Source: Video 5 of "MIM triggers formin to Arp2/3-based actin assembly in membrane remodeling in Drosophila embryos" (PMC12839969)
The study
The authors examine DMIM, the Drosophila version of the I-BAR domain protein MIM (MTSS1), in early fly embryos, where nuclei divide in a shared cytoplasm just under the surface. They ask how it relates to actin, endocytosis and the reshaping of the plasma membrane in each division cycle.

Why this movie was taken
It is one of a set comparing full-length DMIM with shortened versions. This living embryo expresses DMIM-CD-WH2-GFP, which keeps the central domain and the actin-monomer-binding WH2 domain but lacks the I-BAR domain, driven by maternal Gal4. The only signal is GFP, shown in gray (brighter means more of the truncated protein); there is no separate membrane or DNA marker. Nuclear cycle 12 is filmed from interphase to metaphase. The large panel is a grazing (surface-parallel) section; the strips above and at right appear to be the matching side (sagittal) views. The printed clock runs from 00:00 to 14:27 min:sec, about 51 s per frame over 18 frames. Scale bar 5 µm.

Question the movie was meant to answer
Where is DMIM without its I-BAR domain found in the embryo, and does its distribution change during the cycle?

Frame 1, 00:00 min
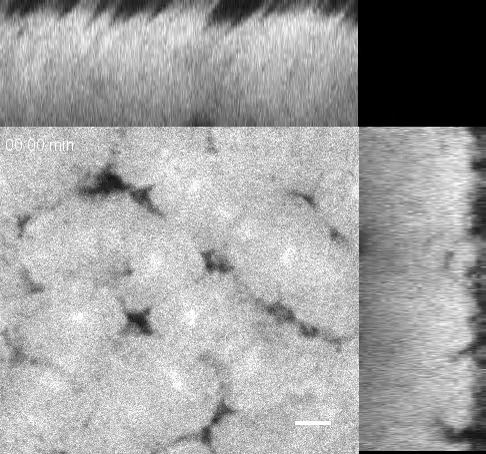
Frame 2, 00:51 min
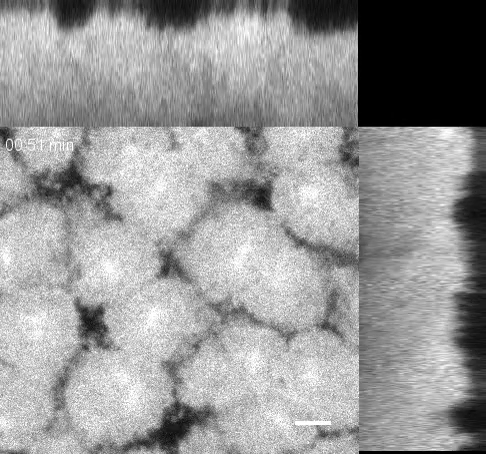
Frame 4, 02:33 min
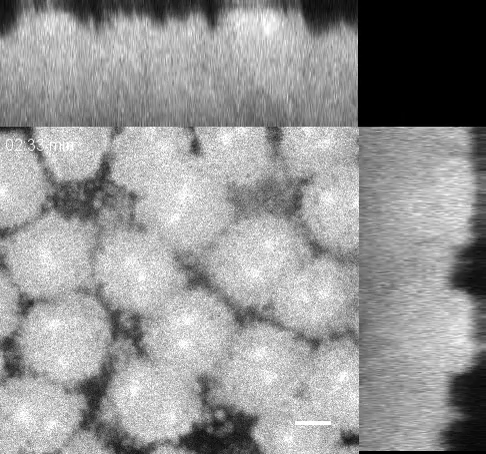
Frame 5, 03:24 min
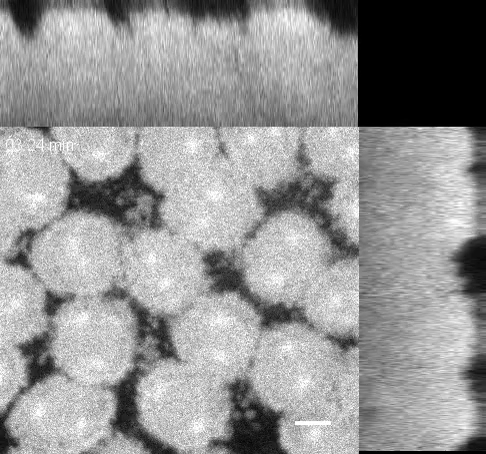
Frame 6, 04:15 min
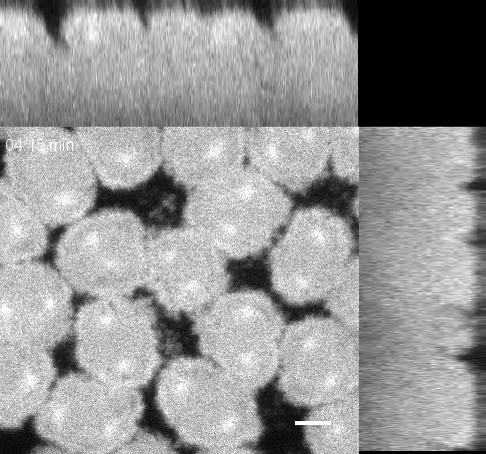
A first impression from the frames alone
The apparent drift is a back-and-forth cortical stroke timed to the cycle, suggesting the movie runs past metaphase. Seen: the buds do not drift randomly. Between frames 1 and 2 the whole sheet jumps in one direction along the long side-view axis (very roughly 6–7 µm by cleft positions). It then travels the opposite way, a few micrometres per frame, from frames 2–9, almost stops from frames 10–16 while the nuclear regions brighten and remain bright, begins to go back in frame 17, and jumps in the original direction by about 10 µm in frame 18. The side-view clefts are sheared the same way in frames 1 and 18 and slightly the other way around frames 6–8, as expected if tissue moved while the stack was acquired. Known: syncytial nuclei move collectively at mitotic exit and return in the next interphase (yo-yo movement), driven by spindle elongation and the cytoskeleton. Inference: frame 1 follows the exit from the previous mitosis and frames 17–18 show exit from this one, so the described metaphase endpoint may be too early. The earlier notes treated this motion as drift. Stage movement or recentring remains possible.

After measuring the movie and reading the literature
Embryo surface sways back and forth each division
The apparent drift in this fly-embryo movie is a back-and-forth slide of the whole surface layer, fastest at the start and end of the filmed cycle; it is probably a collective motion already described for these embryos, and the film probably runs past the metaphase endpoint stated in its caption.

The tests that would decide this, motion relative to a fixed vitelline membrane and staging with a DNA marker, cannot be run: neither is in the movie. What follows is seen in the pixels unless marked as inference.

In the syncytial fly embryo, nuclei and their caps are known to slide collectively along the embryo and settle again after mitotic transitions. The reader proposed that Video 5's apparent drift is this motion and that the movie runs past metaphase.

The motion is real. Registration gives a 6.1 µm jump one way, a 27 µm return over frames 2-14, then 2.2 and 10.3 µm the original way in the last two steps, almost entirely along x. One correction: the supposed pause contains a 3.3 µm step between frames 12 and 13, in 9 of 9 local templates.

Is it tissue or microscope? Side-view clefts lean with velocity on average (Spearman 0.67; 0.54 without the end frames), which favours motion during stacks over jumps between them. But frames 3-4 do not fit, frame 18 depends on depth, and the second side view shows shear without y motion. The two closing steps stretch the sheet by 8-14%; this shows deformation, though caps reshape anyway and the mean shift could be separate. The return is rigid, so slow sliding of the embryo stays possible (~15%). In 6 of 6 movies the fastest step is in the first three or last two, windows chosen afterwards. Only V7, 1 of 5 siblings, clearly repeats the large out-return-out stroke. V1, a membrane-marker control, shows the closing motion, so the truncation is not required.

Staging is inference. Loss of dark nuclei marks envelope breakdown in 4 of 4 suitable siblings; I take Video 5's nuclear filling at frame 11 as the same event. The closing stroke is then centred 6 min later, as in V7, against a quoted 3 min mitotic phase. Against it, V6 moves little at +5.1 min, nuclear fill fades only gradually, and no daughter nuclei are identified. Frames 17-18 are probably (about 75%) anaphase or telophase, and frame 1 early in the cycle. Fig. 3G, aligned on nuclear filling, stops near frames 15-16 (my alignment), so only the movie caption may be too short.

The paper text searched, Figs 2-3 and the review history do not mention the motion. Idema et al., opened, already describe collective long-axis displacement after metaphase and anaphase onset. Nothing new remains beyond its visibility here: useful for staging, and ordinary.

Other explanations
1. Discrete stage move or recentring between stacks (~5%; not excluded for the single rigid 12>13 step). For: near-rigid return. Against: average shear-velocity relation, reversals, similar timing in five other movies.
2. Whole embryo sliding or rolling in its PBS chamber (~15%). For: can be continuous and rigid, would also shear stacks; no fixed landmark visible; Methods describe embryos mounted on a coverslip chamber in PBS. Against: fastest steps at the cycle ends in 6 of 6 movies; deformation in the closing steps of V5 and in V7's last step (+0.057 [0.036, 0.078]).
3. Real cyclic flow, but the movie ends in metaphase (~20%). For: caption and figures say metaphase; motion after metaphase onset is also reported; nuclear fill fades gradually. Against: ~6 min since inferred NEB; clefts look ragged in frames 16-18 (visual); V1 furrows look broken up in its closing-motion frames (visual).
4. Registration or encoding artefact (<2%): unique correlation peaks and agreeing local templates.
5. Caused by the truncated protein (~3%): V1 (tGPH control) and other constructs move too; V5 is the largest, n=1 embryo.

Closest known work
PMC3813724 (Idema et al. 2013, PLoS One; opened). Same: nuclei in syncytial cycles move collectively, almost exclusively along the long axis, after metaphase onset and after anaphase onset, a 'breathing mode' with little neighbour rearrangement, taking up to about half the following interphase to relax. Its metaphase-onset displacement could also account for V5's 12>13 step (inference). Differs: histone-GFP and whole embryo. What is left as new: only that it is visible in this movie, with side-view shear, and its use for staging; no new biology.
Lv et al. 2020 (yo-yo movement): recalled from memory, not found by search and not read; a lead only.
PMC10645513 (cortex-driven flows spreading nuclei) and PMC9259616 (cricket nuclei; mentions pulsed flows in Drosophila): abstracts only, not opened.

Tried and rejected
Search for the vitelline membrane or a static landmark in the contrast-stretched side view: none seen.
Strain in the opening jump: not distinguishable from rigid.
Strain in siblings: of 10 steps fitted, dux/dx was resolved in 1 (V7 20>21, +0.057); V1 16>17 gave a dux/dy gradient of -0.102; V7 2>3 and 20>21 also gave duy/dy of -0.075 and -0.044. So a stretching stroke is not a general result.
Sibling side-view shear was noisy and did not clearly follow velocity; not used.
Side-view shear in the second direction was non-zero in frames 1 and 17 without matching y motion.
First registration script failed and was replaced by a check.

